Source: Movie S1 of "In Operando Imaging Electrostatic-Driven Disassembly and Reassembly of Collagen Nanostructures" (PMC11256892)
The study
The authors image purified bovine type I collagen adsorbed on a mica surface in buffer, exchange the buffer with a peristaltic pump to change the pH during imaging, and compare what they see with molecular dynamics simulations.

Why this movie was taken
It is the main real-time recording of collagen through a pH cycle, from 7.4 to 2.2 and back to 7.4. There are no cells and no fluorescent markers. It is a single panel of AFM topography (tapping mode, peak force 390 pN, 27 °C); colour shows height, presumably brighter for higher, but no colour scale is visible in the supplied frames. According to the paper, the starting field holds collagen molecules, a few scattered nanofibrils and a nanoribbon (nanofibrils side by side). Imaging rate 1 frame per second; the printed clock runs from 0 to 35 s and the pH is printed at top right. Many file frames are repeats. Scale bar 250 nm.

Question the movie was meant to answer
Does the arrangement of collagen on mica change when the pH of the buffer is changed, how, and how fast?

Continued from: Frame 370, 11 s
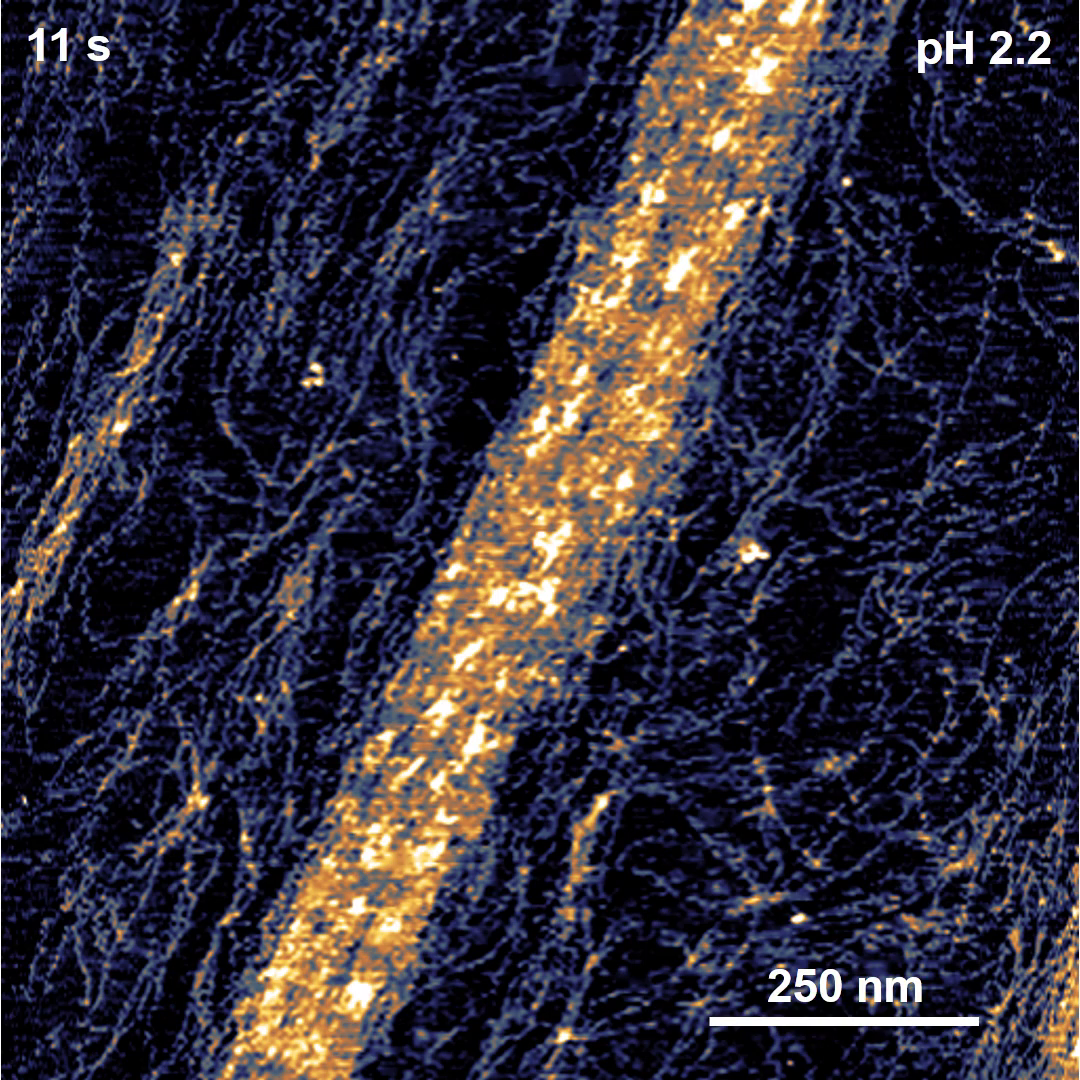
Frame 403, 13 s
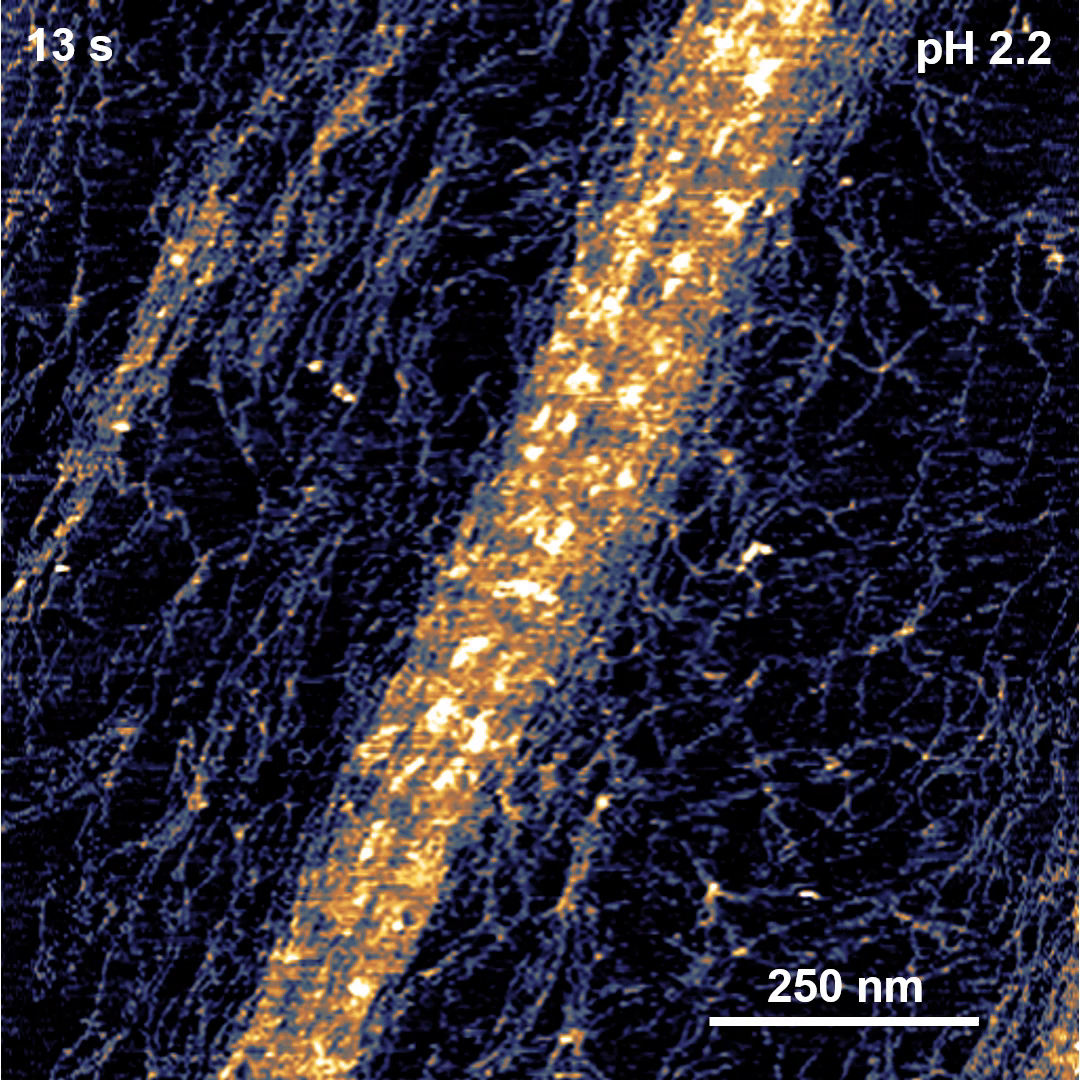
Acid keeps stripping helices from the ribbon's edges, while its stacked core resists. Height is not lost steadily: much of the ribbon's lower half stands taller at 12 s, then drops by 13 s to a narrower core with wide, low margins. So brief a rise could be helices restacking or a change in tip tracking, so I would not call it reassembly. Fine strands now occupy more of the space between the ribbon and the small forked bundle, probably outer helices repelled by their neighbours and caught by the mica. Several tall patches keep their places from 11 s, so some collagen in the core is still held together.

The thin nanofibril breaks into low, separate strands midway along, while its upper part spreads. The short bundles near it regain height, so their fading at 11 s was not lasting. On the far mica, a star-shaped meeting point persists while the strands around it rearrange, suggesting that some contacts hold firmly even at pH 2.2.

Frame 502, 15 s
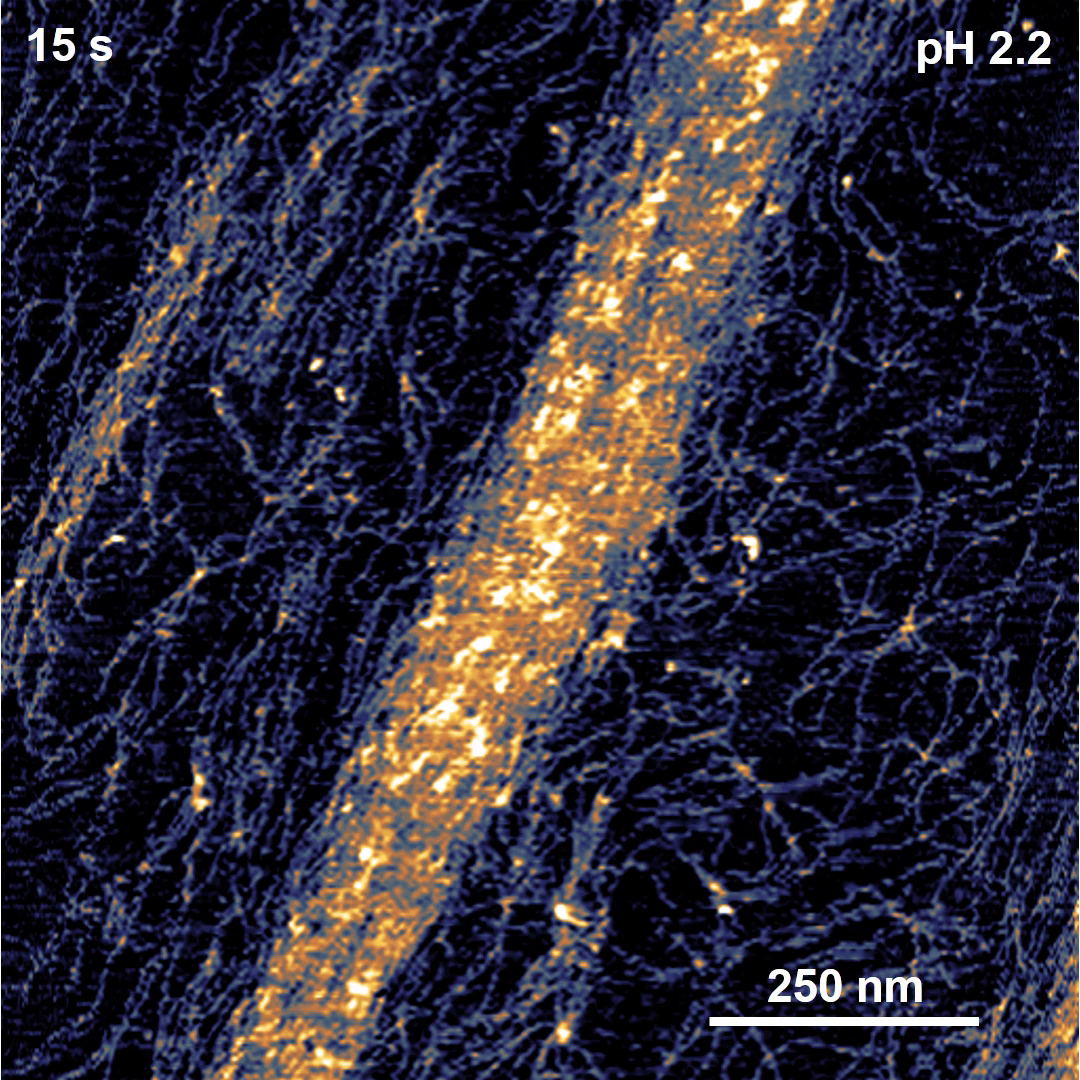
Acid-loosened collagen keeps fluctuating inside a ribbon that holds its course. At 14 s the ribbon stands taller with narrower low margins, and by 15 s it is low again, most clearly in its upper third, where a wide fringe flanks a thinned core. The rise at 12 s and fall by 13 s had the same pattern, so tip tracking is now a likelier cause than helices restacking and separating each second. Several tall patches keep their places throughout, so some stacked contacts survive.

The break I noted in the thin nanofibril at 13 s was not lasting: it is continuous at 14 s, then loosens into fine, roughly parallel strands by 15 s. Its helices probably stay close on the mica even while poorly bound to each other. The short bundles beside it sink again.

On the mica, more long, curved strands are traceable at 15 s. One meeting point persists while its arms rearrange, as expected if helices are pinned at some points and mobile between them.

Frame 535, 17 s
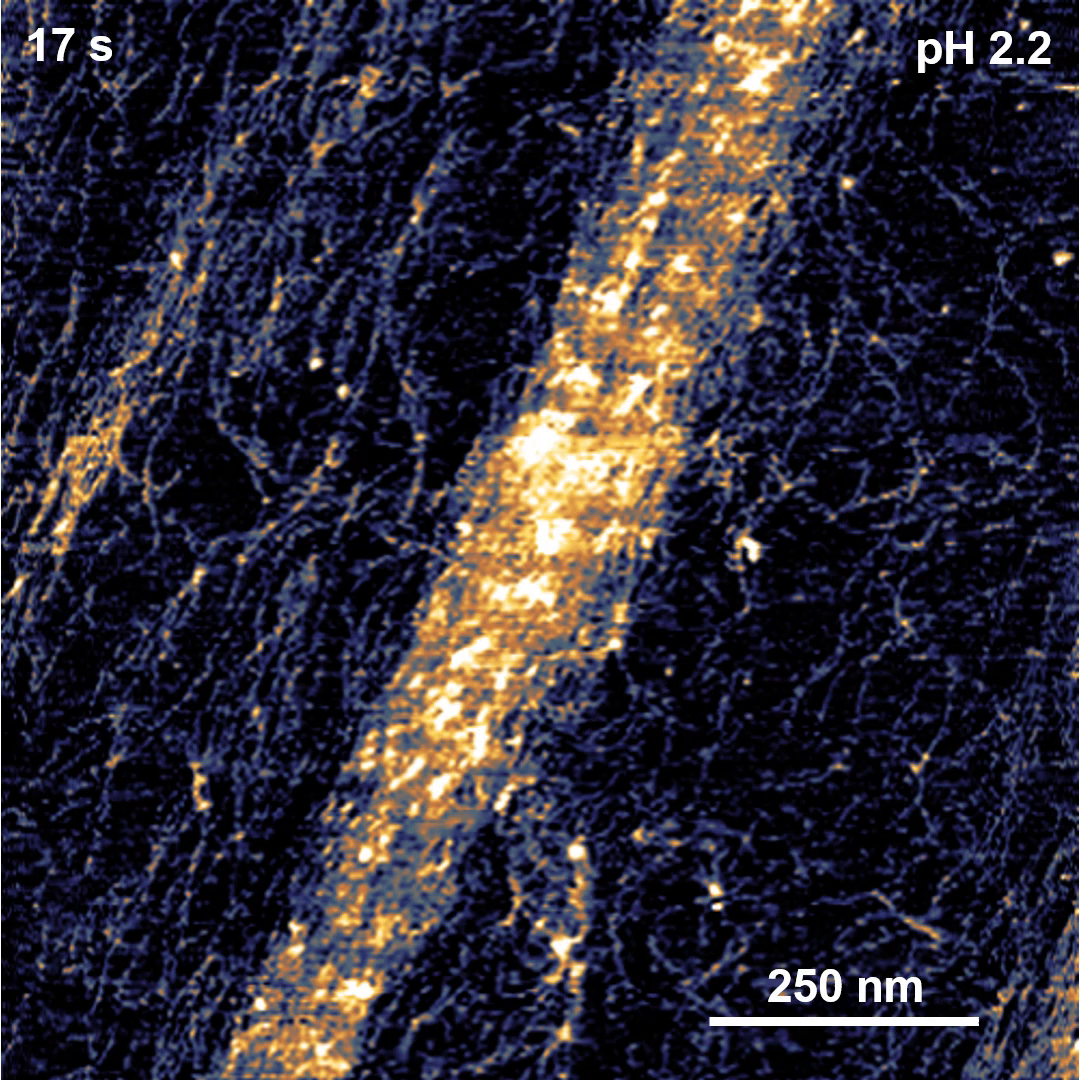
Acid-loosened collagen still holds its course in the ribbon, but the strands on the mica become harder to follow. On the far side, the mesh thins by 16 s, and by 17 s many long curved strands are short and faint. The persistent meeting point loses most of its visible arms. Those helices may be desorbing or moving too fast to trace, although a change in tip–sample force could also hide them. The printed pH is still 2.2, so I would not attribute this to neutralisation.

The ribbon's middle looks much taller at 17 s, but the thin nanofibril brightens across nearly the same scan lines and is cut off abruptly along one of them. A tracking change therefore explains this better than sudden restacking. Several tall patches lower in the ribbon keep their places from 15 s, so some stacked contacts survive. Just below them, the ribbon is low and fringed, and the small forked bundle beside it changes shape again, showing that weakly held helices remain mobile.

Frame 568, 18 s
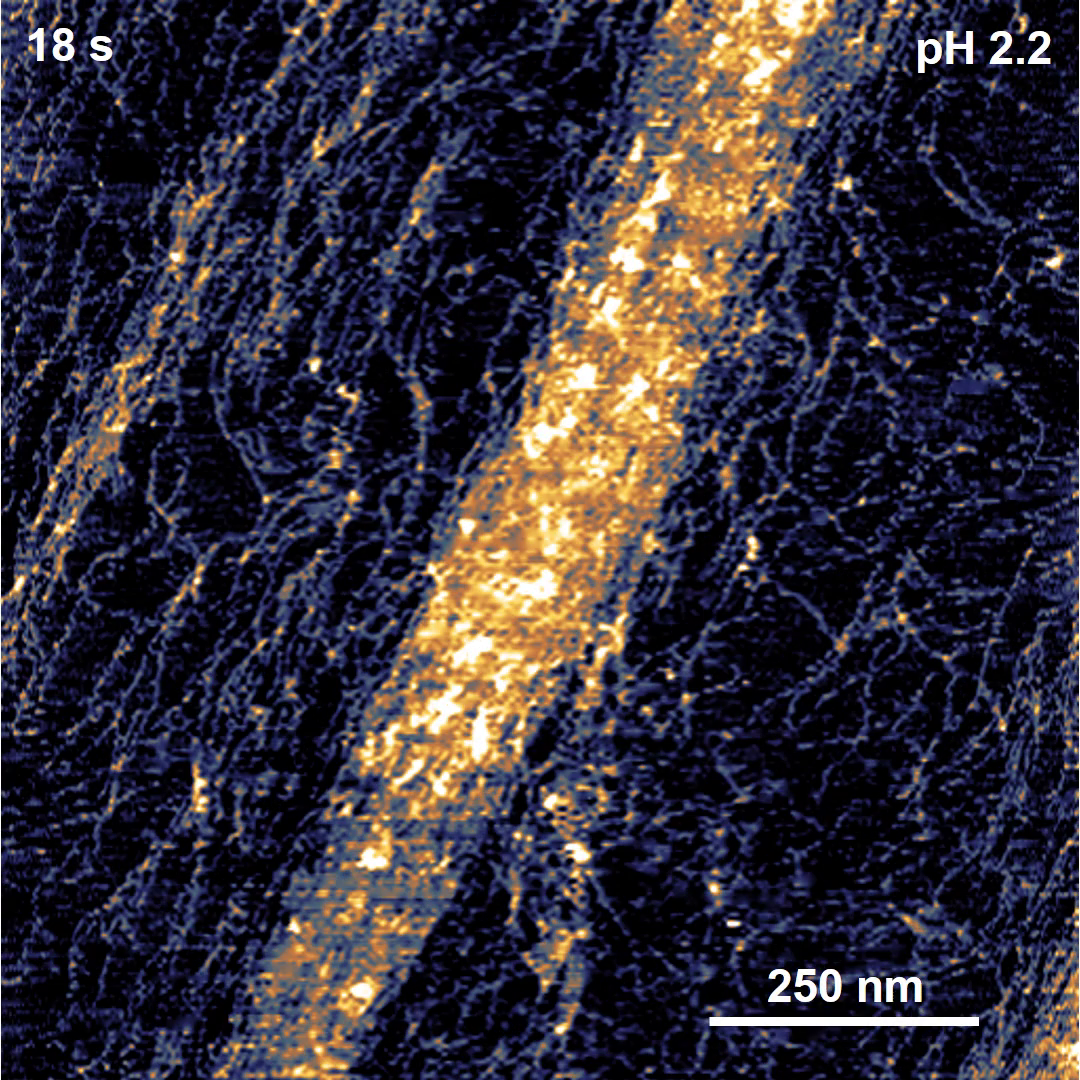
Collagen on the mica is still there and still lying in a mesh, so the loss of strands at 17 s was mostly a loss of detection. By 18 s long curved strands are traceable again on both sides of the ribbon. Several, including the curved ones between the ribbon and the thin nanofibril, return along their old paths, and the far-side meeting point regains arms. Desorption followed by fresh adsorption would be unlikely to restore the same paths within a second, so my suggestion of desorbing helices is now weak.

The ribbon's middle loses its sudden height and the thin nanofibril fades with it, supporting a tracking change. Tall patches above and below stay put, embedded in a nearly gap-free core. At the far margin, a strand now runs down toward the forked bundle, with a dark gap beside the core, probably an outer helix group separating. The bundle itself breaks up and changes shape again. The ribbon's lower end is low and streaked, from mobile helices or poor tracking.

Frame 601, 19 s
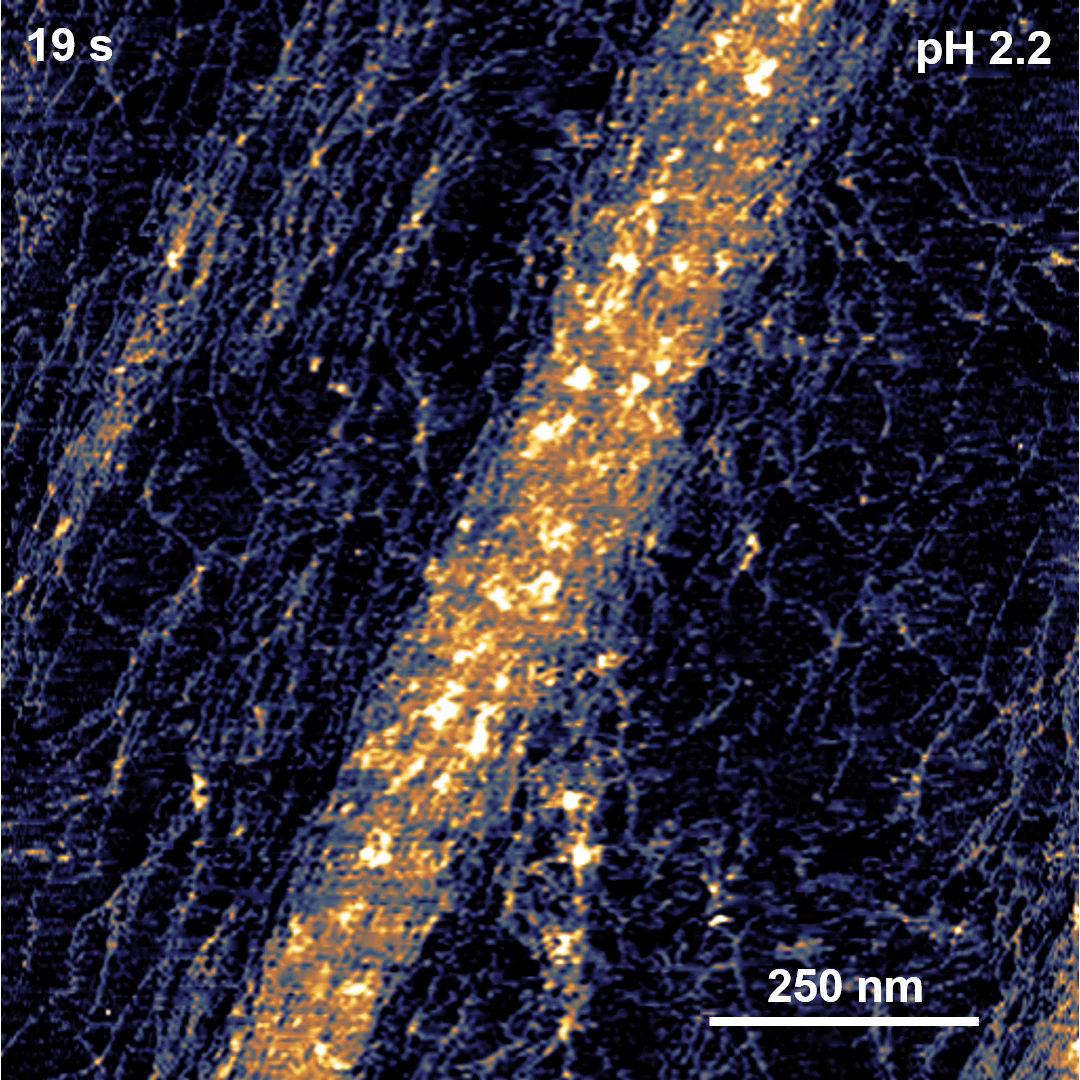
Thirteen seconds into acid, the ribbon is fluctuating around a loosened state rather than coming further apart. Its course and overall width hold. Through the middle, the core drops and the low margins of fine, lengthwise strands widen again, a swing seen before, so I would not count it as new disassembly. Many tall patches stay in place through that drop, which suggests local stacks where residual contacts, perhaps hydrophobic, still hold helices together. The lower end regains height and texture, so poor tracking explains its streaks at 18 s better than mobile helices.

At the far margin, the strand I took for a separating helix group loses height, and fine, low strands now occupy much of the dark gap beside it. Outer helices are probably spreading over the mica there rather than leaving as an intact group. The forked bundle is redrawn as a thin, knotted line. Several curved strands and the far meeting point's arms fade, but given their return at 18 s, this need not mean desorption.

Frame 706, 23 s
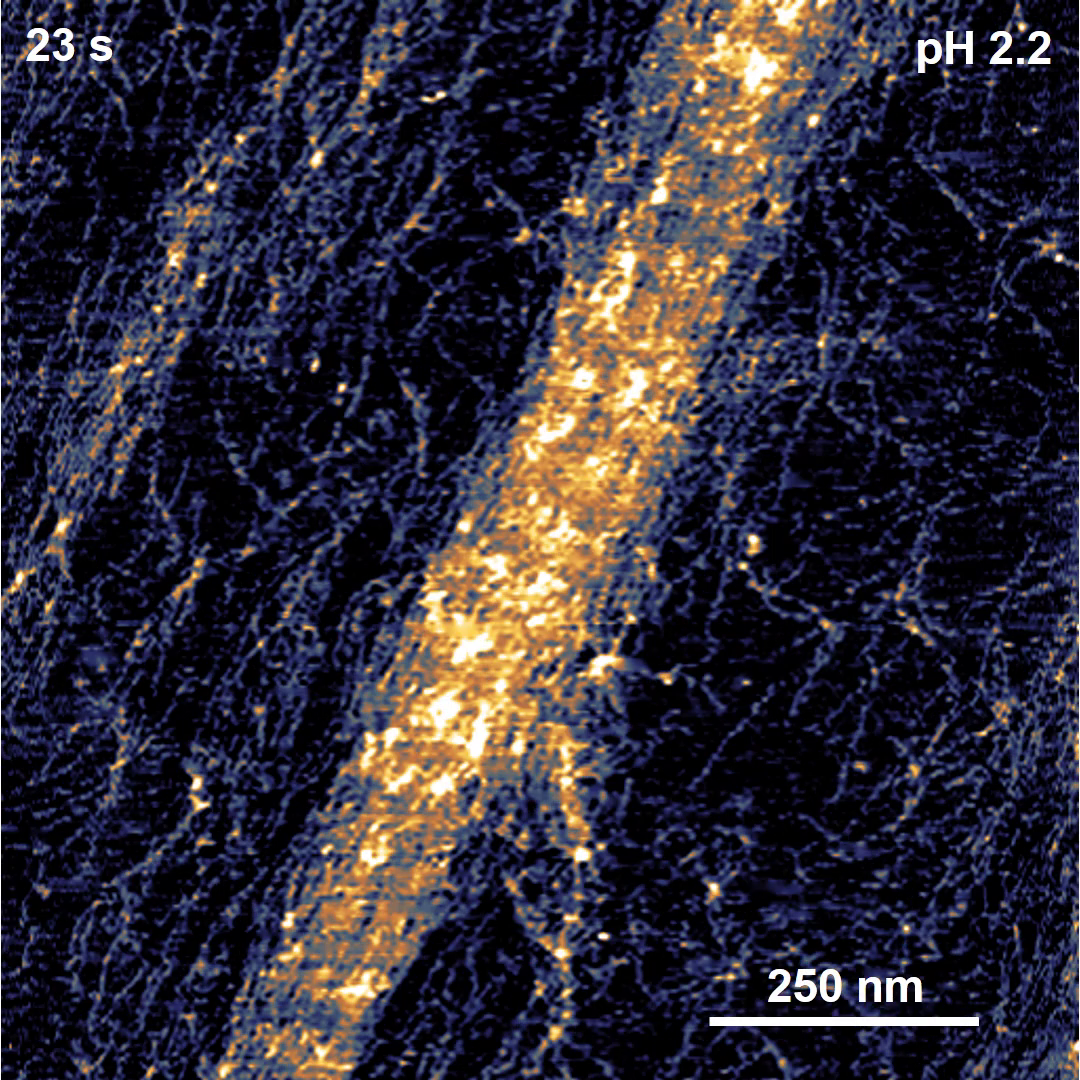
The collagen stays in its loosened acid state. The ribbon neither dissolves nor regains continuous gaps, and many tall patches keep their places through 23 s, so some stacked contacts have now lasted about 17 s in acid. The core's height still swings: its lower end sinks at 20 s, its middle flattens at 21 s, and its lower middle stands tall at 23 s. I would again not read that rise as reassembly.

Rearrangement is clearest where the ribbon meets the forked bundle. Low strands occupy more of the gap at the junction from 20 s, and a taller, broken strand at 22 s becomes by 23 s a line from the ribbon's margin to a knot that has stayed in place since 17 s. That weakens my 19 s view that these helices were simply spreading out; some probably regroup along a line pinned by the knot. The thin nanofibril remains splayed. On the far mica, the meeting point persists while the strands around it shift, so local anchoring still coexists with mobility.

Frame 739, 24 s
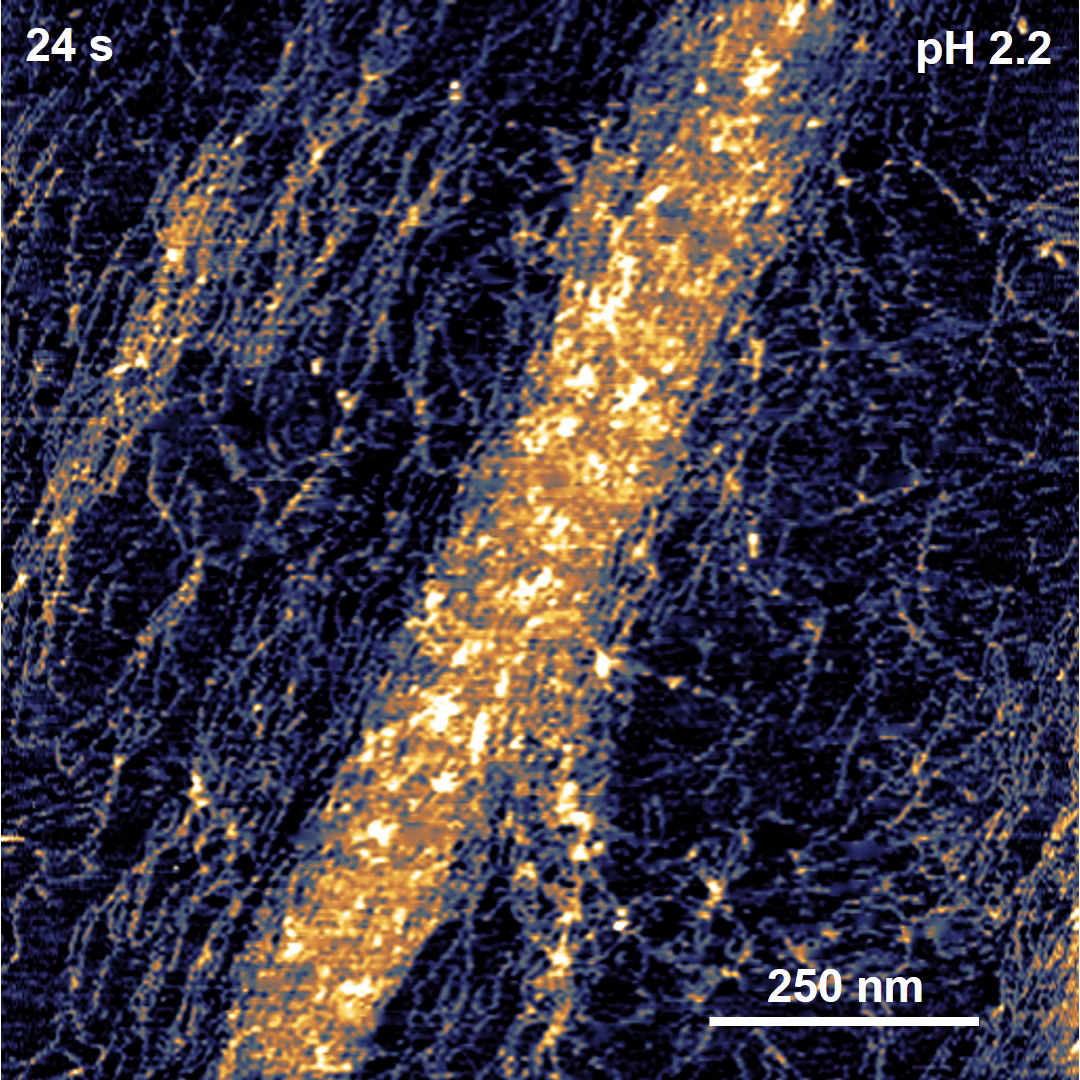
Acid-loosened collagen is still rearranging within a largely fixed footprint, with no sign yet of renewed nanofibril boundaries. The ribbon's upper and lower parts stand taller again, but the thin nanofibril gains height too. Changed tip tracking could therefore contribute, and I would not read the rise as reassembly while the printed pH is still 2.2. Many tall patches again keep their places.

At the junction, the strand running to the persistent knot survives this scan and grows taller around it. This supports the 23 s idea that some helices gather along a pinned line. Low strands now occupy more of the space between that line and the core. Farther up the same margin, fine strands run lengthwise beside a narrow dark gap, probably outer helices partly separated from the core.

Beside the thin nanofibril, more long strands are traceable, roughly parallel to it. On the far mica, several curved strands near the meeting point fade or take new paths, so mobility continues there.

